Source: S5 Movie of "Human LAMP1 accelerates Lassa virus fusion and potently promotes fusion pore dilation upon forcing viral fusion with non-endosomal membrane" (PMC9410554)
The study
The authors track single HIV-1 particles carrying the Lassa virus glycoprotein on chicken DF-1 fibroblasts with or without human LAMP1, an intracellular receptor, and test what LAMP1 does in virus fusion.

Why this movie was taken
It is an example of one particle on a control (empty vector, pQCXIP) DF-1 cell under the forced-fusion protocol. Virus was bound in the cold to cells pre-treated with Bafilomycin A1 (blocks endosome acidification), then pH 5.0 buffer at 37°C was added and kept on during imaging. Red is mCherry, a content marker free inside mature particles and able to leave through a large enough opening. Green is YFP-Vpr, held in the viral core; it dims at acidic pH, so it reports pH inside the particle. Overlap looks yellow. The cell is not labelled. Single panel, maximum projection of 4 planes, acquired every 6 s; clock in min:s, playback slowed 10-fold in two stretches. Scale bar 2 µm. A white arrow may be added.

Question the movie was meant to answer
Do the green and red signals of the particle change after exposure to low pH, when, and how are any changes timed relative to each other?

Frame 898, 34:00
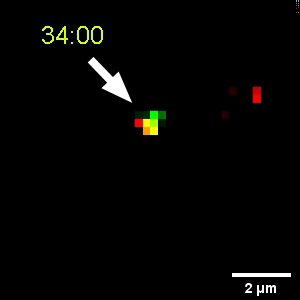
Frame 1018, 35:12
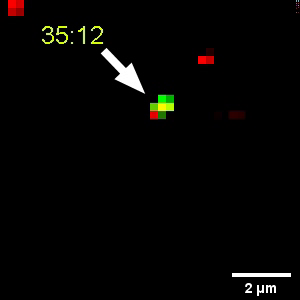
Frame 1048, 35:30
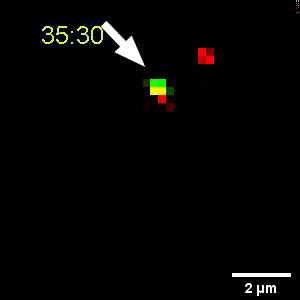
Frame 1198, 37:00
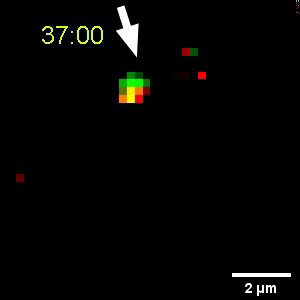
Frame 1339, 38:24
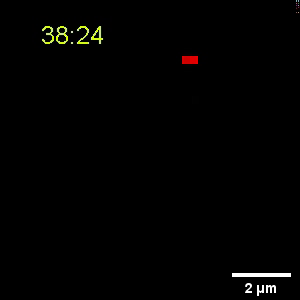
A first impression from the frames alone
YFP-Vpr disappears within about 40 s of mCherry release, much faster than ordinary Vpr shedding. Seen: mCherry is gone at 37:36 while YFP-Vpr is bright. YFP-Vpr is clearly reduced by 38:00 in nearly the same place, last seen at 38:12 and absent by 38:18-38:24. Known: tagged Vpr usually leaves post-fusion cores over many minutes. Inference: four causes are possible. (a) Cytosol next to the pH 5.0 bath becomes acid and quenches YFP again. (b) About 25 minutes of internal acid loosened Vpr from the core, so it follows mCherry out through the wider pore as a slower, larger cargo. (c) The core disassembles early. (d) The core leaves the imaged planes. The decay is graded and the spot hardly moves, which makes a single jump out of focus less attractive.

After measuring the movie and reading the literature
Core marker fades quickly after fusion pore widens
After one Lassa-coated HIV particle lost its red content through a fusion pore, its green core marker faded below the display limit within about 40 seconds; 9 of the 10 release events plotted in the paper show some such fading, mostly slower, and whether the marker left or was quenched again by acid could not be tested.

Said first: the tests that would decide the cause, raw z-planes, an acid-resistant core marker and a neutral-buffer rescue, cannot be run on these files. What is seen is a fading spot in one particle.

The fading is real. When mCherry leaves at 37:36, YFP-Vpr is bright. Over six further acquisitions it falls from 1436 to 308 display units, and at 38:18 it is below the display floor. The apparent half-life is about 15 s, the spot hardly moves, and the signal had not approached zero in the preceding 3.5 min. Because the display is clipped, 'gone' is too strong: Fig 6C ends close to the earlier acid-quenched level.

Similar but mostly slower fading occurs elsewhere. By eye, 9 of 10 plotted release traces decline after release. Of the 3 other release movies, S4 halves in about 11 s and then lingers about 2 min, S2 has a half-life of about 42 s, and S1 loses about a third in a minute. None vanishes as fast as this one. In 5 of 5 plotted no-release traces YFP persists for minutes. Yet S7C, 8D and movie S3 decline without release, and 8C was falling beforehand, so release is not the only route to decline.

Cell-wide acidification is unlikely, since no-release particles stay green under the same bath in other cells and declines occur in neutral medium. Exit of YFP-Vpr after pore dilation is my leading inference (about 0.45); Fig 8A falling below its own quenched plateau supports it in one trace. Local re-quenching is close behind (about 0.35): the Fig 6C end level fits it, and one LASV event of this sort was published.

Loss of YFP-Vpr after fusion is established. Desai and colleagues reported it in 2015, sometimes starting at once, independent of capsid stability, with half-times of 6-20 min. All that is left as new is speed, in one clipped trace. The source plots the fall; its retrieved text does not discuss it, and Figs 7, 9, S8 and S10 do not measure it.

Verdict: observation confirmed, interpretation partly supported, a fast example of a known behaviour.

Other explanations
1. Local re-quenching after pore closure or re-acidification of the particle, about 0.35. For: the viral membrane was already proton-permeable, the bath is pH 5.0, the Fig 6C end level is close to the quenched level, and one LASVpp event with sudden YFP re-quenching at mCherry release was published as transient fusion. Against: graded over about 40 s, just after the pore widened; Fig 8A falls below its quenched level. Not excluded.
2. Cell-wide cytosol acidification, about 0.04. Against: 3 of 3 plotted no-release particles in the acid bath stay dequenched for 16-50 min (6D, 8B, 8D), though in other cells; decays also occur in neutral medium.
3. Leaving the imaged planes or tracking loss, about 0.1. Against: 4 planes 1.5 um apart cover the cell, graded fall, steady position; Desai 2015 excluded it by 3D imaging for its own particles. Raw stacks not available.
4. Acid-loosened core or early capsid disassembly, about 0.05. Desai 2015 saw no effect of capsid stability mutants on shedding; declines also follow acid dwells of about 3 min (4C) and about 10 min (8A). Acid loosening itself was not tested.
5. Bleaching, about 0.01: before release the fitted half-life was about 8 min with a wide interval.

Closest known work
Nearest: PMC4625717 (Desai 2015; opened, long passages read). Same: YFP/GFP-Vpr is lost after mCherry release, at once or after a lag; all 370 tracked ASLV particles within about 15-20 min; one particle lost about 70% shortly after fusion. Differs: ASLV, HIV and VSV-G envelopes, no acid bath, half-times 6.3-20 min. Left as new: only the apparent tens-of-seconds speed after acid-forced LASV fusion, in one particle.
PMC6347298 (opened, keyword passages). Same: LASVpp, same label, one event of dequenching then sudden re-quenching, read as transient pore opening. Differs: IFITM3-positive endosome in A549.
PMC10406333 (opened, keyword passages). Same label and LASV permeabilisation; passages describe YFP as persisting after fusion.

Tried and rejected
Two S4 tracking runs began at a wrong position and returned zeros; corrected in a check. The S1 fit in a check (interval 6-370 s) is distorted by end points where the tracker lost the spot and is not used; raw S1 values are. The late S4 fit is unusable (interval spans infinity). Duplicate frames in slowed sections were collapsed. After review, Figs 7, 9, S8 and S10 were opened and added no post-release YFP data; the statement that no-release particles keep YFP was narrowed because S7C, 8D and S3 decline.

